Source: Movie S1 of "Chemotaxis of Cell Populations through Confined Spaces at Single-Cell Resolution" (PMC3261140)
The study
The authors build a PDMS microfluidic chamber in which parallel microchannels of different widths connect a cell-seeding channel to a channel carrying a chemoattractant (serum, FBS), without external pumps, and film cells in it.

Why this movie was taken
It shows the whole cell population of one device at once. The cells are HOS (human osteosarcoma), with no fluorescent marker or drug mentioned for this movie; the image is greyscale transmitted light. It is a montage of 10 contiguous fields (10x objective in the methods). Channels run vertically as a ladder; labels below give their widths, left to right: 6, 3, 50, 20, 10, 6 and 3 µm. Channels are 10 µm high and, in the standard design, 200 µm long. Cells are seeded on the lower side; the chemoattractant side should be the upper one, as in a related figure. Serum concentration and surface coating are not stated for this movie. Images every 10 min; printed clock 00:00 to 08:10 (hr:min). No scale bar.

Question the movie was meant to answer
What do the cells do over time, in position and shape, and does this differ between channel widths?

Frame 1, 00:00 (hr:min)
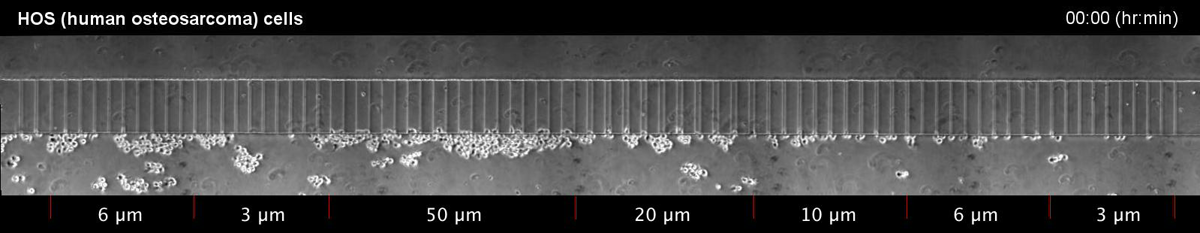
HOS cells, a mesenchymal osteosarcoma line, have been loaded along one side of a ladder of microchannels, and serum should diffuse toward them from the opposite side. In other cells, serum factors such as PDGF and LPA act through surface receptors to bias Rac- and Arp2/3-driven actin protrusion up the gradient, while integrins grip the surface and actomyosin contraction pulls the rear along. The 50 and 20 µm channels should admit a cell with little squeezing. The 6 and 3 µm channels are narrower than a rounded cell, so the body must deform, and the nucleus, usually the stiffest large part, may set the limit at 3 µm. The experiment asks whether cells enter and cross, and how confinement alters their shape and progress.

At the start the cells look freshly settled: nearly all are round and strongly refractile, without the flat lamellae of spread cells, so adhesion has probably barely begun. They are packed against the channel entrances or lie in loose clumps behind. A few round cells already sit just inside the mouths of the 50 and 20 µm channels, presumably lodged there during loading, so these widths begin with a small head start. Bright material at a few 6 µm mouths may be cell edges pressed into the openings. The channels beyond the mouths and the far side are empty. Cells crowd the 50 µm and left 6 µm entrances but form only a thin, broken row at the right-hand 10, 6 and 3 µm groups, so raw counts of crossing cells will partly reflect seeding.

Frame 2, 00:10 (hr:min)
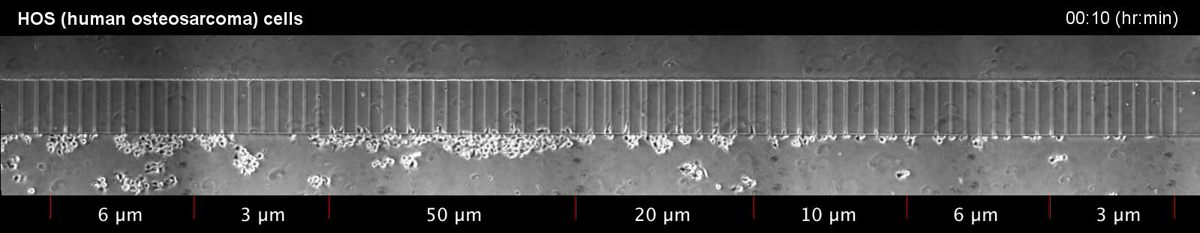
The HOS cells are moving from passive settling to active adhesion, and some are already pushing into the left 6 µm channels. Bright material at several mouths now reaches further in, and appears at one mouth that looked nearly empty. This supports the earlier reading of cell edges in the openings. Assuming the standard channel length, the clearest advance is only about 10 µm, so these are probably leading protrusions or partly squeezed cell fronts; whether nuclei have entered cannot be told.

Cells behind the entrances are losing their round outlines and becoming angular, including in clumps away from any channel. That suggests general spreading, probably as integrins engage the surface and actin protrusions push out the edge, rather than a response to serum alone. Early entry could therefore be spreading into the nearest opening, or a push from crowding or residual loading flow, as well as chemotaxis. No cell has visibly crossed.

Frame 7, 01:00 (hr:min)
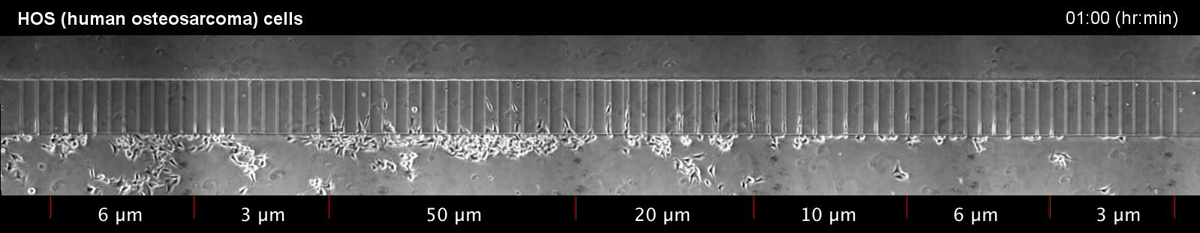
The HOS cells have shifted from spreading to polarized migration, and whole cells are now inside the wider channels. In the 50 µm group, cells stretch into spindles along the side walls. One draws out from a crowded mouth, frees its rear, and by 01:00 lies roughly halfway along as an isolated spindle. Its front gains about 2–3 µm/min, assuming 200 µm channels, fast for a mesenchymal cell. This probably reflects actin-driven extension followed by myosin-driven rear release, with the wall or corner guiding its axis.

The 20 µm channels hold similar elongated cells. Narrower channels are not far behind: a whole cell lies free inside the right-most 10 µm channel, and one left 6 µm cell has its front about 100 µm in, roughly halfway, with its rear still at the mouth. In the crowded part of the left 3 µm group, fronts are only about 25–40 µm in, and most other 3 µm channels look empty, though sparse seeding there complicates comparison.

Cells behind the entrances also elongate, some away from the channels, so serum alone need not explain polarization; crowding or open space could help direct entry. A round cell newly seen in one 50 µm channel may have drifted there. None has visibly crossed.

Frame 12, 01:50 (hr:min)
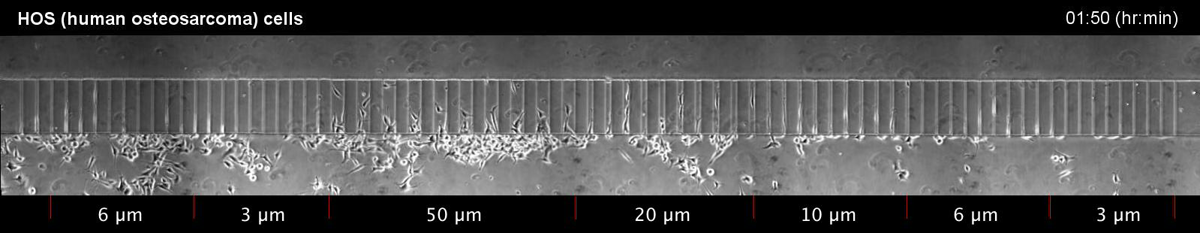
The fastest HOS cells have now traversed channels of several widths. The lead spindle in the 50 µm group advances at about 2–3 µm/min (assuming 200 µm length), becomes teardrop-shaped, then slows over the last quarter and reaches the exit by 01:50. Its neighbour slows similarly. A 20 µm leader reaches the exit by about 01:40. A cell in the right-most 10 µm channel climbs at about 1.9 µm/min and is at its exit by 01:50, so 10 µm need not slow a leader much. The leading 6 µm cell advances steadily at about 1.4 µm/min and is past three-quarters. The slowing in the wide channels could reflect a changed serum gradient or the front meeting the exit edge.

In the crowded left 3 µm channels, fronts in two channels extend by about 30 µm to lie roughly 70 µm inside, so cells do push into this width, only more slowly.

Meanwhile, the round cell in a 50 µm channel moves back toward the seeding side and joins cells near the mouth. This weakens the idea that flow toward serum carries the leaders, at least in that channel. Followers detach from the crowd, some forked or spanning toward both walls, probably with competing protrusions. Clumps also spread away from the channels, so crowding or random dispersal still contributes. No cell is clearly free on the far side.

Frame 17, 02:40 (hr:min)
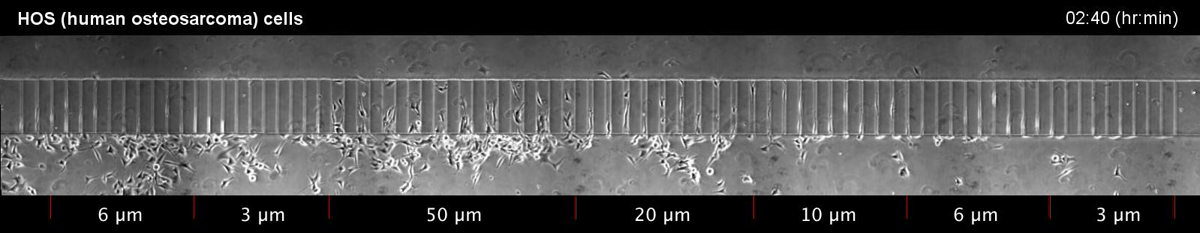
The first HOS cells appear to have left the channels, and the exit now looks like a place where leaders slow down and reorganize. Dark, elongated cells lie just beyond the exits of the 50 and 20 µm groups by 02:10–02:40. Another emerges from the right-most 10 µm channel by 02:10, as early as in the wide channels, and the leading left 6 µm cell pushes its front over the border by 02:40.

Progress varies even within one width. One 50 µm leader climbs at about 1.4 µm/min, assuming 200 µm channels, then broadens near the exit and extends arms toward both walls. A neighbour gains less than half that distance and becomes forked, while an earlier leader lingers at its exit. Competing protrusions, or a changed gradient there, may weaken polarity.

In the left 3 µm group, one front extends to nearly 100 µm, about half the channel, a second gains about 15 µm and a third stalls near 65 µm. Cells therefore enter this width slowly and unevenly, though nuclear passage is unresolved. Behind the channels, clumps loosen and cells spread in several directions, so undirected dispersal continues alongside any chemotaxis.

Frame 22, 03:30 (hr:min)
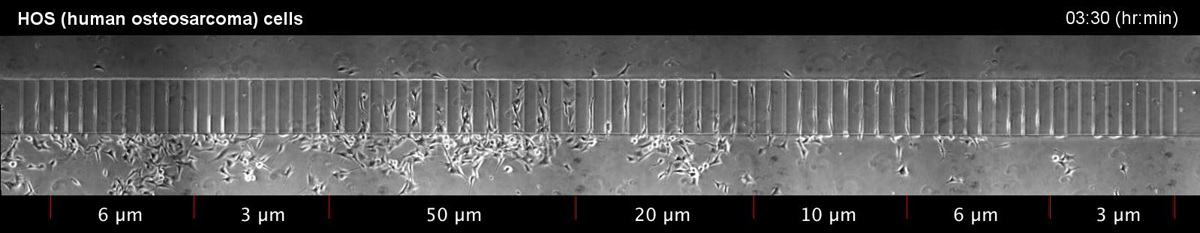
Confinement to 6 µm slows the HOS cells but does not block them. In the left 6 µm group, the leader that climbed at about 1.4 µm/min is at its exit around 02:40 and clear of the border by 03:00, the first whole-cell crossing at this width. Its nucleus must therefore have squeezed through, since the whole body is out. A second cell in the same channel barely moves, and a neighbour one channel over gains only modest ground, so width alone does not set speed.

In the left 3 µm group, the bright bars that mark squeezed cell material reach about 65–95 µm in three channels, a third to nearly half of the way. A bar that long could hold much of a cell confined to this cross-section, so parts of cell bodies are probably inside, but without a nuclear label the nucleus cannot be placed.

More cells now lie beyond the 50 and 20 µm exits, and a second has emerged from the 10 µm group. Most stay close to the border and several turn along it, probably because the gradient is shallow there or the edge offers a contact guide.

On the seeding side, clumps keep loosening. One spindle retracts, rounds and re-elongates, while another cell drags a long tail away from the channels, so undirected migration persists beside any chemotaxis.

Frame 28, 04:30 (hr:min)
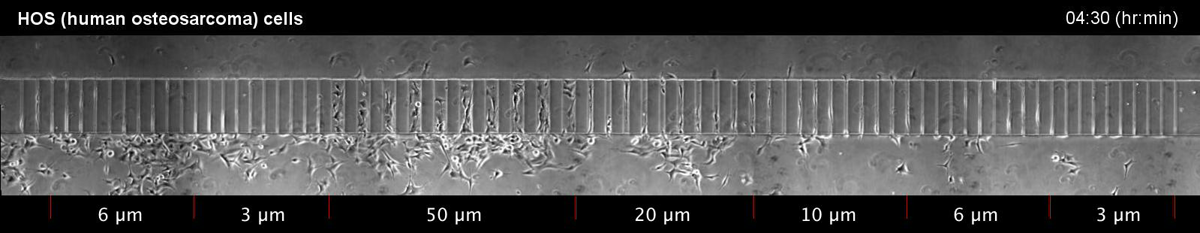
The HOS cells in the 50 µm channels have slowed, and they are changing shape more than they are advancing. A forked leader partly rounds up around 03:50, then re-elongates and nears the exit by 04:30, probably having dropped competing protrusions and rebuilt one front. Behind it, a round cell and its elongated companion climb together at only about 0.6 µm/min, assuming 200 µm channels. In the next channel, a cell with arms toward both walls gains even less, and another near an exit hardly moves. Competing adhesions, traffic or a flattening serum gradient could explain this; the movie cannot separate them.

Cells in narrower channels meanwhile keep advancing. Three 10 µm cells that climbed at about 0.9 µm/min reach their exits and begin to emerge by 04:10–04:30, so a single-file channel can now match or outpace a crowded wide one. In the left 6 µm group, the cell that had stalled behind the first leader resumes at about 1.2 µm/min. In the right-hand 6 µm group, a slender cell reaches its exit by about 04:10 and then lingers, so the exit pause is not confined to wide channels. Left 3 µm fronts mostly lie a third to half of the way in and gain little.

On the seeding side, a round cell appears in the 50 µm crowd by 04:00 and becomes an adjacent pair by 04:10, possibly a division, though detachment or overlap could look similar.

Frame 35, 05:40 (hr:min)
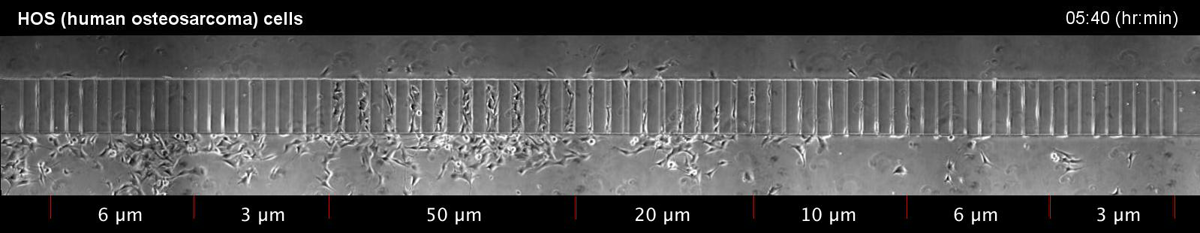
The HOS cells in the 50 µm channels now behave as crowded files, and reaching the exit does not mean leaving it. One leader covers its last stretch within about 20 min, then spreads across the opening and stays there as a V from about 05:00 to 05:40, probably because adhesions on both corners balance its pull. Behind it and in the next two channels, followers lie end to end or side by side with little net climb. Contact inhibition, traffic or a shallower serum gradient could each explain this. In another file, the round refractile cell that had been climbing turns around after about 05:00 and moves back roughly 50 µm by 05:40 (assuming 200 µm channels). It never spreads, so neighbours or slow fluid movement probably carry it.

Traffic cannot be the whole cause: in a neighbouring channel, a leader with free space ahead goes from forked to spindle by 04:50 and back to branched by 05:40, gaining only about 15 µm. Its polarity seems unstable.

Cells still leave narrow channels: two left 6 µm cells emerge, one by 04:40 after climbing at about 1.3 µm/min and one by about 05:20 after climbing at only 0.6. Cells beyond the 10 µm exits mostly stay near the border, though the earliest of this middle group has drifted about 50 µm past it. The 3 µm groups show no clear crossing, and seeding-side cells keep reshaping without collective advance.

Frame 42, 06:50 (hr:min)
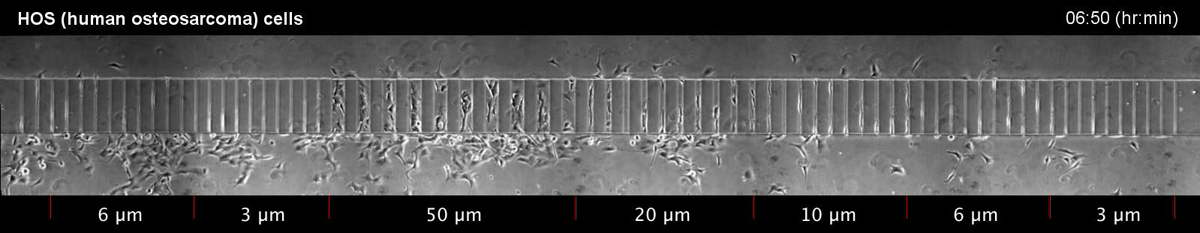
The HOS cells in the 20 µm channels now show that the exit pause can end with release of the rear. One cell already mostly outside shortens its tail within the channel and pulls it clear by about 06:20, probably as actomyosin contraction breaks the rear adhesions. A second emerges by 06:20 but hugs the border and, by 06:50, seems to extend back into the opening. A third stays hooked over the edge, so exit is not a committed step.

Behind them, followers differ. One file climbs about 1 µm/min, assuming 200 µm channels, with gaps opening between its cells; another stretches until leader and follower separate. A newly entered cell elongates from a crowded mouth, while a neighbour gains only about 20 µm. Close following therefore does not always stall cells.

On the seeding side, two linked cells part, leaving a thin strand, probably a retraction fibre or tether. An adjacent round pair never spreads, perhaps poorly adherent or dying. The 3 µm channels still show no clear crossing.

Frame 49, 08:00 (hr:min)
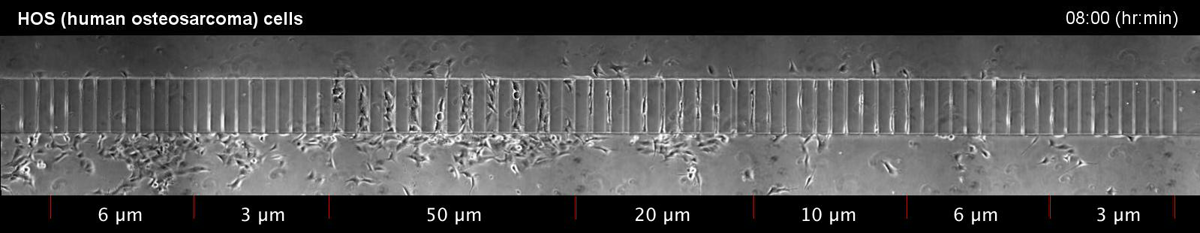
The HOS leaders straddling the 50 µm exits show that a bridge across both corners can hold a cell for a long time, and that letting go of one side frees it. One leader arches between the corners until about 07:20, gathers at a single corner by 07:40, then threads out along that wall by 07:50, its tail still inside at 08:00. This fits balanced adhesion as the brake, probably resolved when one adhesion fails and actomyosin pulls the cell toward the other. In a nearby channel, a V-shaped cell keeps its bridge but extends a thin protrusion past the border from 07:50.

Leaving is not always followed by moving on. The first cell out of the left 6 µm channels, which had wandered nearly 90 µm beyond the border, continues back toward it and lies against it by 07:40. Little serum gradient may remain there, or the edge may attract cells. On the right, two more 6 µm cells emerge by 07:50–08:00.

Followers in the 50 µm channels climb only modestly, even below open space, and one file lengthens as cells fill from the mouth. Several channel cells round up, including one near the leftmost 50 µm exit by 07:50. This could be mitotic rounding or temporary loss of adhesion; no division is visible.

Several 3 µm fronts lie about half of the way in, but none clearly crosses.

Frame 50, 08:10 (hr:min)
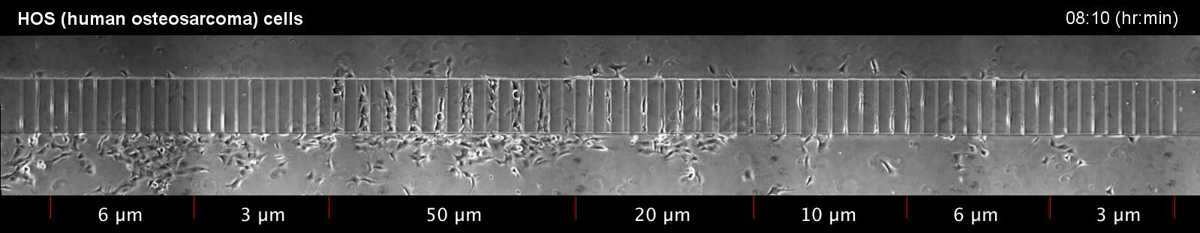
The HOS cells end the movie still remodelling their shapes, with little new progress across the barrier. One exception is a left 6 µm cell that had waited at its exit and now lies outside the border, so a long exit pause can still end in release. Behind the left 6 µm channels and the unlabelled ones beside them, one spindle lengthens by roughly 15 µm (assuming 200 µm channels) and a smaller cell swings its axis to point obliquely toward the entrances. Protrusion in open space is therefore still quick, probably through continued actin assembly. A fan-shaped cell keeps its broad edge facing away from the channels, so serum does not orient every cell. A round pair here stays unspread, consistent with poor adhesion, recent division or dying cells.

Inside the adjacent narrow channels, cell bodies move no more than a few micrometres, although one seems to extend a thin process ahead, suggesting that protrusion can outpace the confined body.

Over eight hours, cells cross the 50 and 20 µm channels, leave at least five 10 µm channels and about six 6 µm channels, and clearly cross none at 3 µm. There, fronts in several channels reach about 80–130 µm but get no further. Nuclear stiffness is a plausible cause of the delay, but uneven seeding and unlabelled nuclei leave that unproven.

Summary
HOS cells settle, grip the surface and polarize, then crawl through channels toward the presumed serum side. The likely engine is actin protrusion at the front, integrin adhesion and actomyosin release of the rear, though no marker reports these. At 00:00 nearly all cells are round and packed at the entrances, a few just inside the wide mouths. By 01:00 they are spreading, and spindles climb the 50 and 20 µm channels, the fastest at roughly 2–3 µm/min (assuming 200 µm length). Leaders reach 50, 20 and 10 µm exits by 01:40–01:50, and cells lie beyond all three by 02:10. A 6 µm cell is out by about 03:00. About 18 cells lie beyond the border by 04:30. From about 04:00, many 50 µm cells branch, round up or queue with only modest net advance, while 10 and 6 µm cells keep emerging. Some leaders straddle the exits for long periods, several emerged cells stay near the border, and one 6 µm cell wanders nearly 90 µm out, then returns to it (06:00–07:40). Seeding-side clumps disperse in several directions throughout, so random motility, crowding and any chemotaxis act together.

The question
The movie answers partly. Cells change from round (00:00) to elongated and migratory (01:50), then accumulate beyond the exits (03:30, 06:50, 08:10). Width affects shape: 50 µm channels hold spindles, forked cells and files, whereas narrower channels force slender, single-file bodies. It probably affects pace too. The fastest 50 µm leaders move at 2–3 µm/min and a 10 µm leader at about 1.9, with three later 10 µm cells at about 0.9. Tracked 6 µm cells average 0.3–1.45 µm/min. Cells cross at 50 and 20 µm and leave at least five 10 µm and about six 6 µm channels. None clearly crosses at 3 µm, where fronts in several channels reach 80–130 µm and then gain little. In the companion movie of HOS cells in 6 and 3 µm channels, whole cells do exit 3 µm channels, so this width looks like a delay rather than an absolute block. Uneven seeding at 00:00, especially sparse on the right, prevents fair comparison of crossing rates. Without a no-serum control or visible gradient, chemotaxis itself is unproven.

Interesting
First, exits act as pause points: leaders bridge both corners, and one escapes after gathering at a single corner (07:20–07:50). Balanced adhesions may brake exit. The pausing is well supported, the mechanism only plausible. Imaging paxillin, rounding the corners or mildly inhibiting myosin would test it.

Second, some 50 µm leaders lose polarity and slow despite free space ahead (04:50–05:40), and one escaped cell turns back to the border. A flattening gradient or competing protrusions could explain this. I am fairly sure of the behaviour, unsure of the cause. A fluorescent dextran tracer, refreshed serum and a uniform-serum control would help separate them.

Third, cells confined to the same 6 µm width differ about fivefold in speed, and one cell changes pace: it stalls behind a leader that exits by 03:00, then resumes at about 1.2 µm/min from around 03:40 and reaches the exit by about 05:00. A fixed property such as nuclear size could explain differences between cells but not this restart; traffic, polarity or cell-cycle stage might. The differences are clear in about nine cells, the cause speculative. Labelling nuclei and cell-cycle state, altering lamin A/C and seeding single cells per channel would test it.

